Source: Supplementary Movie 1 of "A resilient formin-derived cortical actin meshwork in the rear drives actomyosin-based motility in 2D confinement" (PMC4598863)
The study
The authors look for proteins that assemble actin in the cell cortex of migrating Dictyostelium discoideum amoebae. They tag formins with GFP, film where they are, and test what one of them, formin A (ForA), does in cells moving freely or squeezed under agar.

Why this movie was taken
It is part of the basic description of where ForA is found. Growth-phase cells lacking their own ForA (forA- knockout) were given back the complete protein, including its C-terminal regulatory (DAD) region, fused to GFP. Left panel: GFP-ForA fluorescence (green, confocal, 488 nm excitation). Right panel: the same field in transmitted light, called pseudo-phase contrast by the authors. Cells are unconfined on a glass-bottom dish in phosphate buffer. The printed clock is min:s, from 00:00 to 08:10, over 100 frames (about 5 s apart if evenly spaced). Scale bar 10 µm.

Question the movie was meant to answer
Where in the cell is full-length GFP-ForA found, and does its distribution change as cells move or change shape?

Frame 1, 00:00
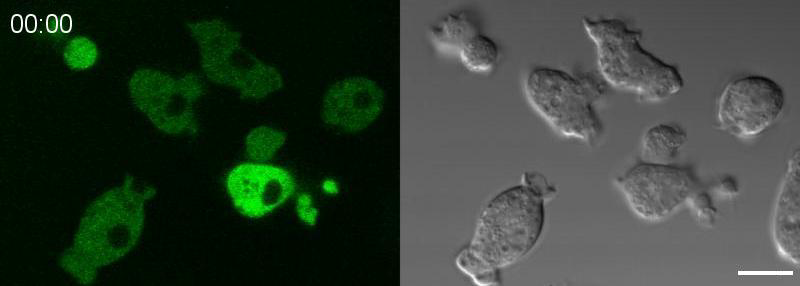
These Dictyostelium amoebae crawl by remodelling the actin cortex, a thin network under the plasma membrane. Arp2/3 complex builds its branched filaments and formins nucleate and elongate unbranched ones, while myosin II contracts the network, mostly at the rear and sides. From work on related formins, the C-terminal DAD probably folds back onto the N-terminal region and holds ForA inactive until a Rho-family GTPase and other cues release it. Because this GFP-ForA keeps its DAD, the movie can test whether the regulated protein stays in the cytosol or is recruited to particular stretches of cortex as cells move.

At the start, GFP-ForA is mainly cytosolic. It fills the cell bodies and reaches into protrusions, with no convincing cortical rim or enrichment at one end, although a small bound pool could be hidden under the soluble signal. Several cells exclude it from one large rounded compartment, probably the nucleus, though a vacuole is possible; the brightest cell also has smaller gaps, likely vesicles. Brightness differs greatly between cells, most simply because expression varies. Some cells are elongated with ruffled or knobbed ends, while another is nearly round, so shape already differs without obvious ForA polarity. The small bright bodies beside the brightest cell may be its lobes, joined outside the confocal plane, or detached fragments.

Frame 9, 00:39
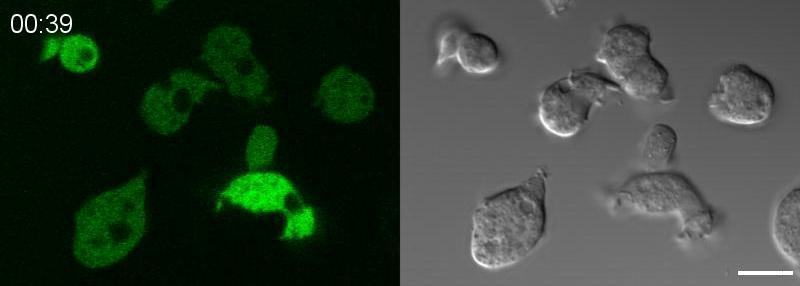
The cells reshape quickly while GFP-ForA stays mainly cytosolic. The brightest cell settles an earlier doubt: its separate bodies become visibly continuous with it by about 00:19, so they were lobes of one cell rather than fragments. That lobe broadens into a ruffled protrusion, and the large excluded compartment comes to lie at its neck. Actin assembly probably pushes the lobe out, with cytoplasm flowing in behind. GFP-ForA fills it to roughly the level of the cell body, as a soluble protein would, without marking its edge.

The large elongated cell draws in one knob while its opposite end appears to swallow fluid. A two-pronged cup there becomes a ring around a ForA-free space by 00:04; the space turns into a clear, round vesicle at the base of the narrowing cup by 00:29 and sinks into the cell body by 00:39, leaving a tapered tip. This inward passage fits a macropinosome, although lip closure itself is not resolved. Neither cup wall, vesicle nor tip enriches ForA. The rounded far-right cell also shows no rim as it begins to ruffle. Much of the regulated formin may be autoinhibited, but transient or weak cortical binding remains possible.

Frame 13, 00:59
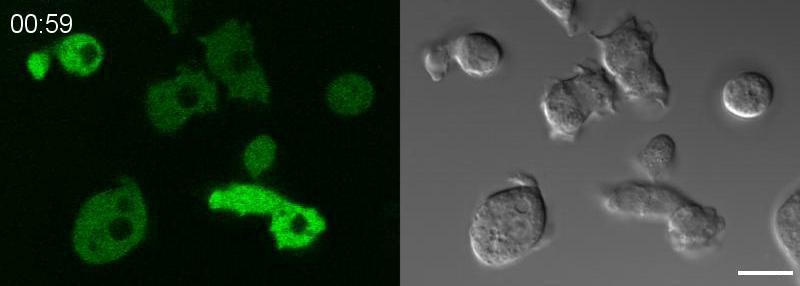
The brightest cell shifts its contents into its ruffled lobe: the large excluded compartment passes from the neck into it by about 00:49, and the lobe then widens while the old body narrows. Cytoplasm and organelles are thus moving toward the lobe, probably pushed by contraction behind as actin assembly enlarges the front. One such compartment travelling with the cell body fits a nucleus. The large cell also holds smaller voids, one of them the vesicle it took in from its cup, now lying clear and round beside its probable nucleus.

The brightest cell's opposite end draws its thin tip into a blunt knob, slightly brighter than the adjoining body by 00:54–00:59. This might be early ForA accumulation at a retracting rear, but a thicker knob of organelle-free cytoplasm would look the same, and no cortical line is resolved. The upper-left cell's side lobe likewise brightens at 00:59 to about a fifth above its body, filled evenly rather than rimmed.

The far-right cell that had begun to ruffle instead becomes a smooth sphere, and the large cell retracts its taper. Cortical tension probably drives both, yet neither gains a ForA rim, so rounding alone does not visibly recruit it.

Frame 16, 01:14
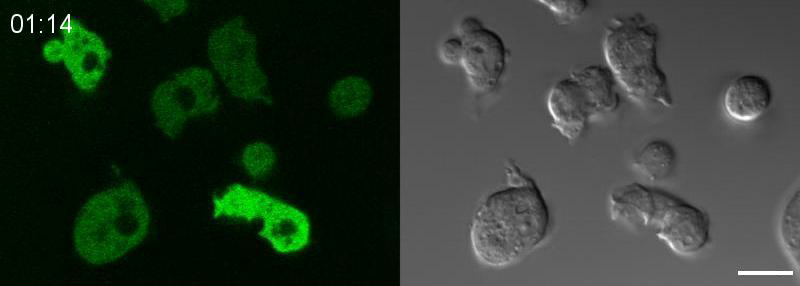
The brightest cell may be changing polarity: its ruffled lobe smooths, while the opposite blunt end broadens and sprouts pointed projections by 01:14. GFP-ForA shows no lasting build-up at the opposite end, which weakens the case for early rear recruitment.

The cell at upper left remodels fastest. A new knob bulges from its body by 01:04 and broadens into it by 01:09, while its older side lobe fades from the confocal plane. A smooth, round bulge then stands at that side by 01:14. It may be a pressure-driven bleb, or the old lobe drawn in and back into focus; ForA fills it without a rim, as a soluble protein would.

The large cell raises a narrow protrusion carrying almost no signal, probably because it is thin or out of plane. The vesicle that came from its cup loses its round outline in transmitted light and looks flattened by 01:14, while its ForA-free gap blurs. In Dictyostelium, macropinosomes are known to shrink as they are processed (PMC6304743), which probably explains this; contractile vacuole discharge or a change of plane could look similar. ForA does not collect around it.

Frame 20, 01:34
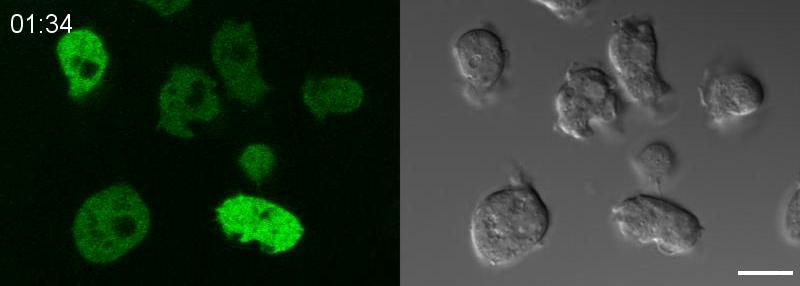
The brightest cell swings back toward its former blunt end, which supports the polarity change suspected earlier. That end widens, the neck fills in, and the large excluded compartment moves out of the rounded lobe toward the neck by 01:29. Only small gaps remain at 01:34, so a nucleus may have left the confocal plane, or a vacuole may have emptied. The two lobes merge into one compact body without ForA marking either end.

The upper-left cell bulges on its opposite side at 01:19, then resorbs its bulges into a smooth ovoid by 01:29–01:34. Such brief, round bulges fit blebs, pushed out by pressure and probably retracted by a rebuilt actomyosin cortex. No ForA rim is resolved during retraction.

The spherical cell breaks symmetry: a lobe emerges partly out of focus at 01:24 and becomes a ruffled side by 01:34. The separate ForA patch at 01:29 is probably a slice through this lobe, because continuous cytoplasmic signal soon replaces it.

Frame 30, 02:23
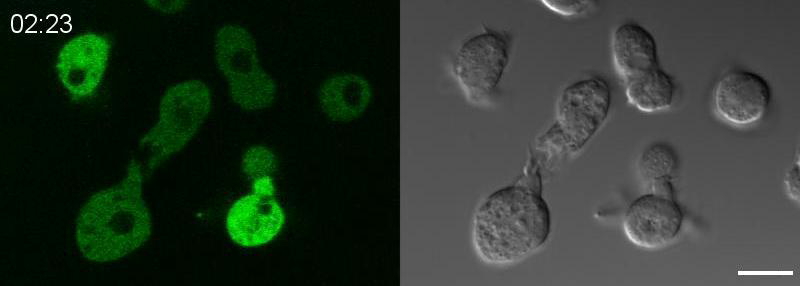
The brightest cell loses polarity, then tries a new direction. Its ruffled outline smooths from 01:43 and the cell is nearly spherical by 02:08, probably because cortical tension outweighs protrusion. By 02:13 a small knob bulges toward the small round body beside it, and widens by 02:23. ForA fills the knob about as brightly as the cell body, without a rim, so neither rounding nor this bulge visibly recruits it. The separate speck lies at the tip of a thin, out-of-plane projection. The large excluded compartment is back by 01:43 and persists, favouring a nucleus that had left the plane over an emptied vacuole.

The large cell raises a thin, curved cup by 01:58, then a ruffled lobe that tapers toward its neighbour, whose own ruffled end extends to meet it. Faint ForA lines there are no brighter than cytoplasm.

The cell that had broken symmetry rounds up again by 02:08, so that polarity was transient. The elongated cell pinches into two lobes around 02:08, but the neck then widens.

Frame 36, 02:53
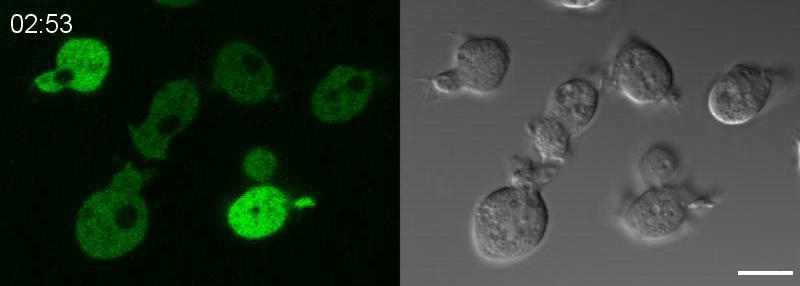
The brightest cell abandons its latest protrusion: the knob facing the small round body shortens and broadens into the cell by about 02:38, and by 02:53 the body is a smooth ovoid in the confocal plane. Its protrusive activity has not stopped, however. Transmitted light shows blurred projections on both sides through about 02:43, so the cell is probably still pushing actin-filled extensions out above or below the plane. The large excluded compartment leaves the plane. The dimmer round body stays well below this cell's ForA level even where they touch, so it probably does not share cytoplasm with it. The separate bright patch from 02:48 lies on one of those projections, so it is probably cytoplasm entering focus rather than ForA recruitment.

The upper-left cell extends a lobe that opens into a small cup around 02:43–02:48, possibly macropinocytic, though uptake is unresolved. Its large excluded compartment, probably the nucleus, then shifts toward the neck. The far-right cell breaks symmetry again, sprouting a small projection by 02:33 and elongating, whereas the two-lobed cell rounds up.

The facing ruffles of the large cell and its neighbour keep remodelling without fusion. ForA marks neither rounding cortex nor new fronts.

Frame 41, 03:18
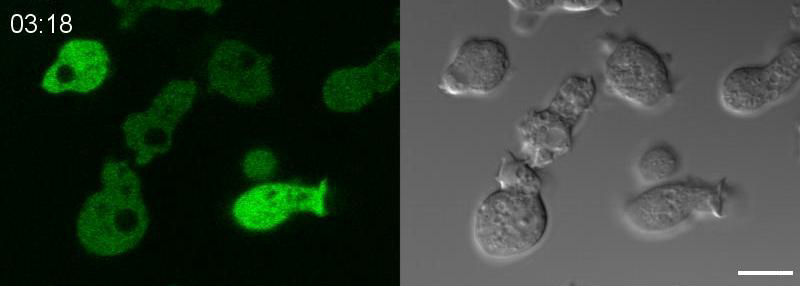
The brightest cell builds a new front along its thin projection. The isolated ForA patch joins the body by 02:58, supporting the view that it was a slice through this projection. The projection then lengthens and widens, and by 03:18 it ends in a flared, two-pointed edge while the body tapers into it. Actin assembly probably spreads the edge as cytoplasm and small vesicles flow in behind. ForA fills the front about as brightly as the body; the slightly brighter edge at 03:18 stays within the range found in the body and is too brief to count as recruitment.

The large cell's neighbour passes its large ForA-free compartment through a narrow waist into its ruffled end. The compartment is already at the waist by 02:53, is squeezed into an oval at 02:58, and rounds up inside the ruffled end by 03:13–03:18, where it matches a smooth, round body in transmitted light. A single compartment that deforms and rounds again is probably the nucleus, carried forward as cytoplasm streams into the new front. No ForA coat surrounds it.

The upper-left cell absorbs its lobe, whereas the far-right cell extends a broad one. Neither shows a ForA rim.

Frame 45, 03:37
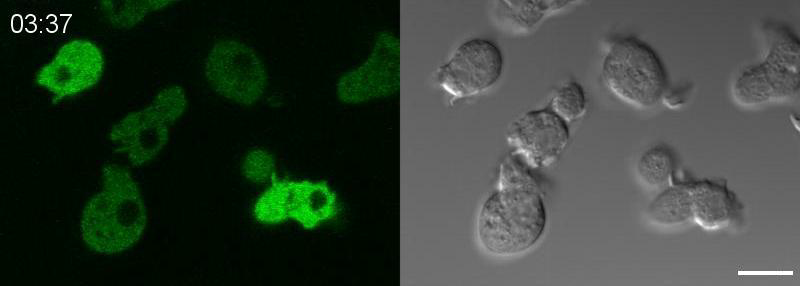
The brightest cell shifts its mass into the new front. The front widens and grows pointed corners while the rounded body behind it shrinks, as if contraction were driving cytoplasm forward. An irregular ForA-free gap appears in the neck at 03:22, then enlarges and rounds within the front by 03:37. It is probably the nucleus returning to the confocal plane, although a macropinosome is possible; no clear vacuole stands out in transmitted light. The slightly brighter edge seen at 03:18 is gone by 03:22, so it was not lasting recruitment. A thin, filopodium-like spike from the neck now reaches the small round body, with ForA no brighter inside it than in the cytoplasm.

The large cell's neighbour keeps its probable nucleus in the ruffled half, while its old body narrows to a small knob behind and the ruffled end puts out fingers by 03:37. Most of its contents have thus moved forward, again probably squeezed by contraction at the rear.

The upper-left cell extends thin projections, also without a ForA rim.

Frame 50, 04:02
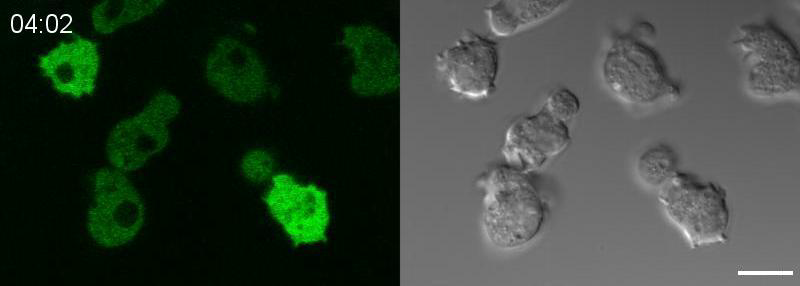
The brightest cell completes the transfer of its mass: the rounded body behind merges with the front by 03:47, leaving one compact cell, probably through contraction at the rear. Its front then smooths at 03:52, so it lasted under a minute, though pointed corners return at that end by 04:02. Meanwhile the spike facing the small round body swells into a knob by 03:52 and a blunt lobe by 04:02, as cytoplasm apparently flows in. ForA fills this lobe at about body level, with no rim or tip signal. The round ForA-free compartment fades after 03:52, again fitting a nucleus leaving the confocal plane.

The upper-left cell sprouts short spikes around much of its outline, suggesting actin protrusion without a single dominant front. The large cell broadens its tapered end against its neighbour, which absorbs its fingers. The formerly two-lobed cell draws in its side knob as a small, round, possibly bleb-like bulge appears at its opposite end, and the far-right cell's broad lobe becomes notched and puts out fingers.

No protrusion, retraction or contact recruits ForA detectably.

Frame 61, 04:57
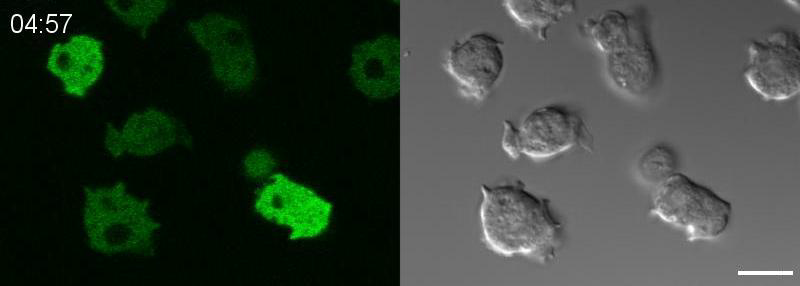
The large cell and its neighbour end their contact. The neighbour draws in its end knob and elongates, leaving a thin bridge that narrows by 04:27 and is gone by 04:37. Contraction probably overcame weak adhesion. Just before parting, a notch at the neighbour's contact end gives way to a small, enclosed ForA-free gap by 04:22, which matches a clear vacuole in transmitted light and stays there to 04:37. It may be a macropinosome, though a contractile vacuole is possible. Freed, the neighbour shortens and raises thin projections at opposite ends by 04:57, while the large cell rounds smoothly, then sprouts points around its edge. Neither the parting ends nor the new projections enrich ForA.

The formerly two-lobed cell's bulge becomes a thin, curved ruffle by 04:12, so my bleb reading now looks less likely than actin-driven protrusion. By 04:57 it is a broad lobe, filled with ForA at about body level. The far-right cell rounds up by 04:27, then ruffles again, without a rim.

The brightest cell tapers away from the small round body, then blunts by 04:37 as side points come and go. Its probable nucleus, back by 04:12, ends nearer that body. Its ForA remains cytosolic throughout.

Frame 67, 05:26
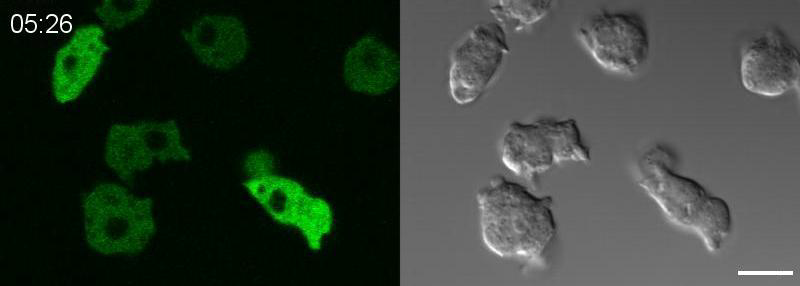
The brightest cell stretches along one axis as both ends push outward. A waist forms by 05:01, and its far lobe sends out a thin spike that lengthens until about 05:16, then thickens into a blunt lobe by 05:26. Actin assembly probably extended the spike before cytoplasm flowed in, as this cell did earlier. ForA fills the lobe at about body level. At the end beside the small round body, a notch at 05:21 is replaced by a small enclosed ForA-free gap at 05:26. This may be a cup closing into a macropinosome, though a vesicle entering the confocal plane would look similar; no ForA coat surrounds it.

The large cell's neighbour sprouts points around its edge, then pinches into two lobes and reaches back toward its former partner. The upper-left cell smooths abruptly into an elongated ovoid after 05:21, and the cell that was two-lobed early in the movie merges its new lobe into its body. Cortical tension probably drives both, yet neither gains a ForA rim.

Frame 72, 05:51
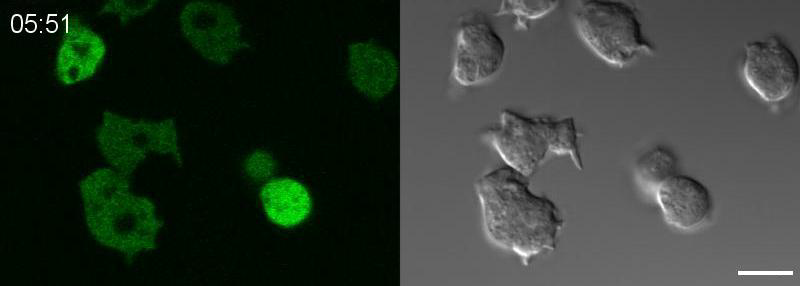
The brightest cell loses its polarity within about 25 s, collapsing from a two-ended form into a near-sphere. Its far lobe narrows to a knob by 05:36, shrinks to a dim bud at 05:41 and is essentially absorbed by 05:46, probably as protrusion stops and cortical actomyosin pulls it in. ForA stays diffuse, with no lasting signal in the knob and no rim on the sphere. The small enclosed gap seen at 05:26 persists to 05:36, so it was a real vesicle, though its origin remains unclear. The large gap fades again, as expected of a nucleus leaving the plane.

The upper-left cell shortens while a ForA-free gap becomes distinct at its narrow end, matching a clear, round vacuole in transmitted light. It may be a contractile vacuole or macropinosome; no ForA coat is visible.

The large cell extends a broad lobe back against its former partner, both bearing pointed projections. Neither their renewed contact nor these fronts enrich ForA.

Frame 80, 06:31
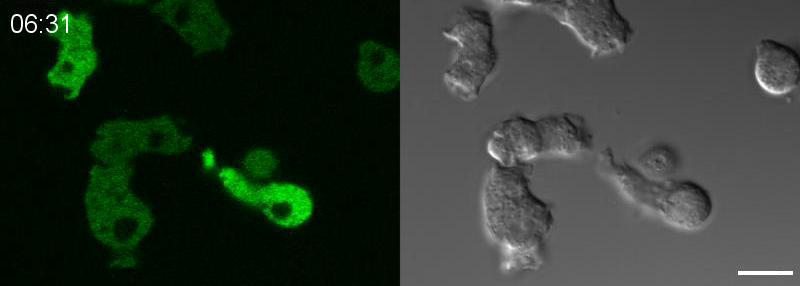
The brightest cell breaks out of its sphere and repolarizes within about 25 s, so the rounding was a pause rather than a lasting arrest. Faint, out-of-plane ForA beside it at 06:11 becomes a thin projection by 06:16, curving past the small round body. The projection thickens by 06:26 and is longer still at 06:31, extending more than 10 µm from a still-round body. Actin assembly probably drives the tip while cortical pressure pushes cytoplasm in behind. ForA briefly looks brighter at the tip than along the shaft, but only to about body level, fitting a shaft partly out of plane. The separate patch at 06:31 lies on a projection continuous in transmitted light, so it is not a shed fragment. The probable nucleus returns by 06:16 and stays behind in the body.

The large cell pushes a thin ruffle away from its partner, which draws in its long spike but stays in contact. The upper-left cell elongates and sprouts points, its vacuole-like gap persisting to at least 06:16. No ForA rim appears in any of them.

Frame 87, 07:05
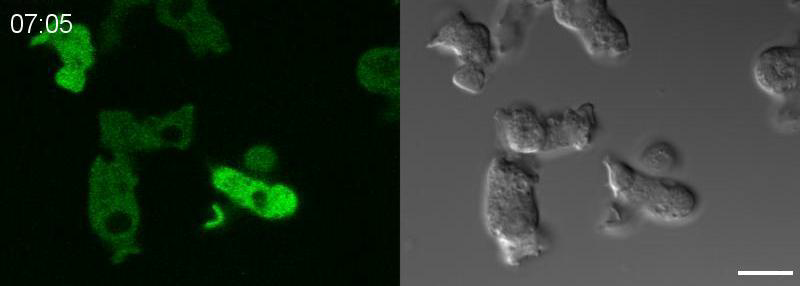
The brightest cell moves its contents into the projection it sent past the small round body. The isolated ForA patch grows a two-pointed tip, then joins the shaft by 06:40, confirming it was never shed. The tip shortens into a blunt lobe by 06:45, the rounded rear shrinks, and the probable nucleus shifts to mid-cell, fitting contraction behind that drives cytoplasm forward.

A second projection arises beside the shaft: blurred in transmitted light from about 06:40, it enters focus by 07:00 as a thin, curved strip of ForA that lengthens by 07:05. It is probably a slice through an out-of-plane ruffle or cup wall; ForA there is no brighter than in the cell body, so it need not be cortical recruitment.

The upper-left cell constricts behind a smooth, round lobe at one end by 06:55 while spikes form opposite. The lobe stays joined to the body and may be a contracting rear or a bleb; ForA fills it evenly. The large cell straightens, and its partner's free end squares off with thin points. ForA rims none of them.

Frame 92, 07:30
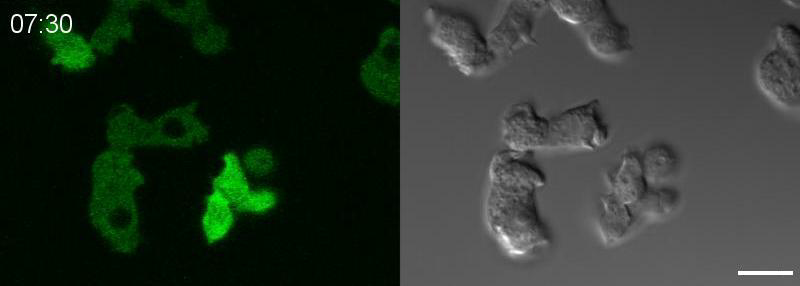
The brightest cell turns its second projection into a competing front. The thin strip seen at 07:05 thickens into a crescent by 07:10 and a solid lobe by 07:20, visibly joined to the body by 07:30. This favours a growing pseudopod entering the confocal plane over a persistent cup wall. As the rounded rear shrinks, contraction probably drives cytoplasm into this lobe. The cell's older front also grows a thin spike with a small knob, which broadens into a blunt tip by 07:30, leaving three lobes. ForA fills the new lobe to about body level without marking its edge, so the strip was not lasting cortical recruitment. The probable nucleus fades from the plane again.

The upper-left cell draws in its round lobe by 07:20 and its opposite projections by 07:25, becoming a smooth, elongated ovoid partly out of plane, then ruffles as a dim neighbour extends alongside. The large cell's partner sends out a spike that broadens by 07:25, while the large cell smooths its ruffled end. None shows a ForA rim.

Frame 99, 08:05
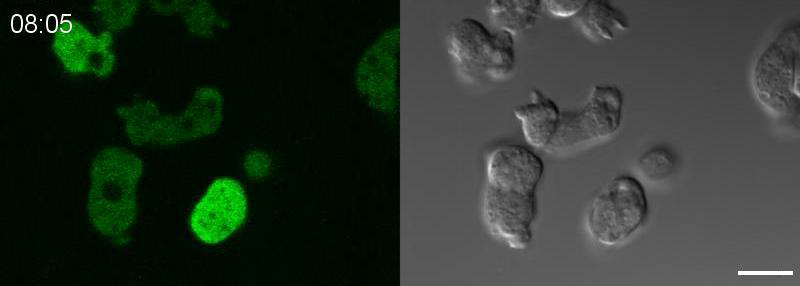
The brightest cell abandons its competing fronts and rounds up again. Its three lobes merge within about 5 s, leaving only a spike from one, which is absorbed by 07:40, so the "competing front" I described was short-lived. Knobs and scallops then persist along one side until 07:55, suggesting local actin protrusion, before the outline smooths by 08:00 to an ovoid, drawn back from the small round body. Cortical tension probably outweighs protrusion. ForA stays cytosolic around small vesicle-like gaps; no clear rim forms, though this strong signal could hide weak binding.

The large cell's partner raises a thin, curved wall at its free end by 07:55. It encloses a cup-like space at 08:00 and gives way to a rounded lobe by 08:05, possibly a macropinocytic cup, though closure is unresolved. ForA outlines the wall no more brightly than the cytoplasm, fitting a thin fold.

The upper-left cell grows a side lobe containing a ForA-free gap, probably a vacuole or enclosed cup, without an unusually bright coat.

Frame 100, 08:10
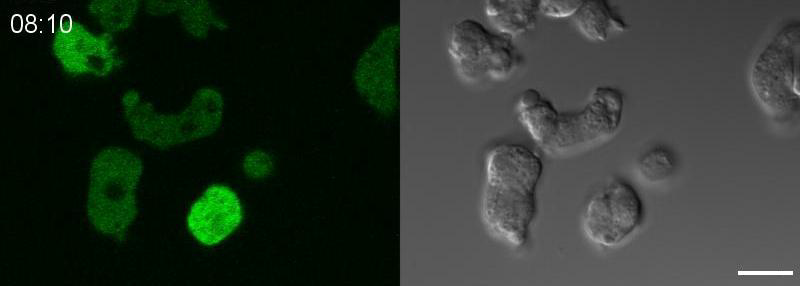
The cells end the movie still remodelling, with full-length GFP-ForA cytosolic. In 5 s the curved cell touching the large one replaces the pointed projections at one end with a smooth, round knob. Its actin protrusions have probably collapsed there, though a small bleb is possible. The rounded lobe at its opposite end now holds a more distinct ForA-free gap, which strengthens the macropinocytic-cup reading, but closure remains unseen. The large cell draws its end knob into a short taper, the upper-left cell's side lobe turns jagged, and the brightest cell becomes more compact. None of them gains a ForA rim.

Across eight minutes of protrusion, retraction, rounding and contact, no lasting cortical enrichment was resolved. By contrast, the study's companion film of ForA lacking the DAD shows a bright line along the rear cortex of a crawling cell. A bound pool that strong would have stood out here, so the retained DAD probably keeps most ForA autoinhibited and off the cortex in these unconfined cells. A small bound pool may still be hidden under the soluble signal, and this movie does not test confinement.

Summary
Dictyostelium amoebae change shape through a balance: actin assembly pushes protrusions out, while cortical tension, probably from myosin II, rounds the cell and retracts its rear. Over eight minutes this balance shifted repeatedly in each cell, and neighbours were often in opposite states at the same moment. The brightest cell reversed polarity around 01:14–01:34 and was nearly spherical by 02:08. It built a new front from 02:58 and moved its mass into it by 03:47. It collapsed to a near-sphere by 05:51, sent out a projection about 14 µm long by 06:31, formed competing lobes by 07:30, and ended compact at 08:10. The large cell apparently took in a vesicle from a cup between 00:04 and 00:39, and its neighbour squeezed its probable nucleus forward into a ruffled front by 03:18. These two cells parted by 04:37 and were touching again by 05:51. Throughout, full-length GFP-ForA filled bodies and protrusions like a soluble protein and was excluded from a probable nucleus and smaller vesicles. The DAD probably keeps most of it autoinhibited.

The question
Full-length GFP-ForA is mainly cytosolic, and its distribution follows cell shape without lasting enrichment at front, rear or cortex. The movie answers this clearly for the bulk protein. Smooth cells (05:51, 08:10), spiky cells (04:02) and a strongly elongated cell (06:31) all lack a cortical rim; the cell edge is typically no brighter than the interior. In the study's companion film, ForA lacking the DAD forms a rear cortical line about twice the interior level or more, so a bound pool of that strength would have been seen here. Brief bright spots, such as the edge at 03:18 and the tip at 06:31, either vanished or matched the cell-body level, and the isolated patch at 06:31 later joined its cell.

The answer is only partial for a small or transient cortical pool, which soluble signal could hide. Confinement is not tested here, and the DAD's role follows from the comparison rather than from this movie alone.

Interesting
1. The brightest cell repeatedly loses polarity (about 02:08, 05:51, 08:00). This could be ordinary excitable behaviour of unstimulated cells or an effect of high ForA. I am confident of the shape changes, but not of the cause. Polarity lifetime could be compared with GFP level, and with wild-type and forA- cells.

2. The small, dim round body stays compact and shows no obvious nucleus-sized void, only a small vesicle-like gap around 03:57–04:22. A thin thread ran from it toward the brightest cell at 01:34–02:03, yet their ForA levels stayed different. It could be an anucleate fragment, a quiescent cell or a slice through a cell mostly out of plane (low confidence). DNA and membrane dyes with z-stacks would tell; photobleaching would test for shared cytoplasm.

3. Cup-like folds appear without strong ForA recruitment. In the large cell the space inside a cup became a clear vesicle that moved into the body by 00:39 and later lost its round shape, which fits macropinocytosis (fairly high confidence). Later cups, as around 02:43 and 08:00, are less certain because closure is unseen. Fluorescent dextran uptake with an F-actin reporter would test it.

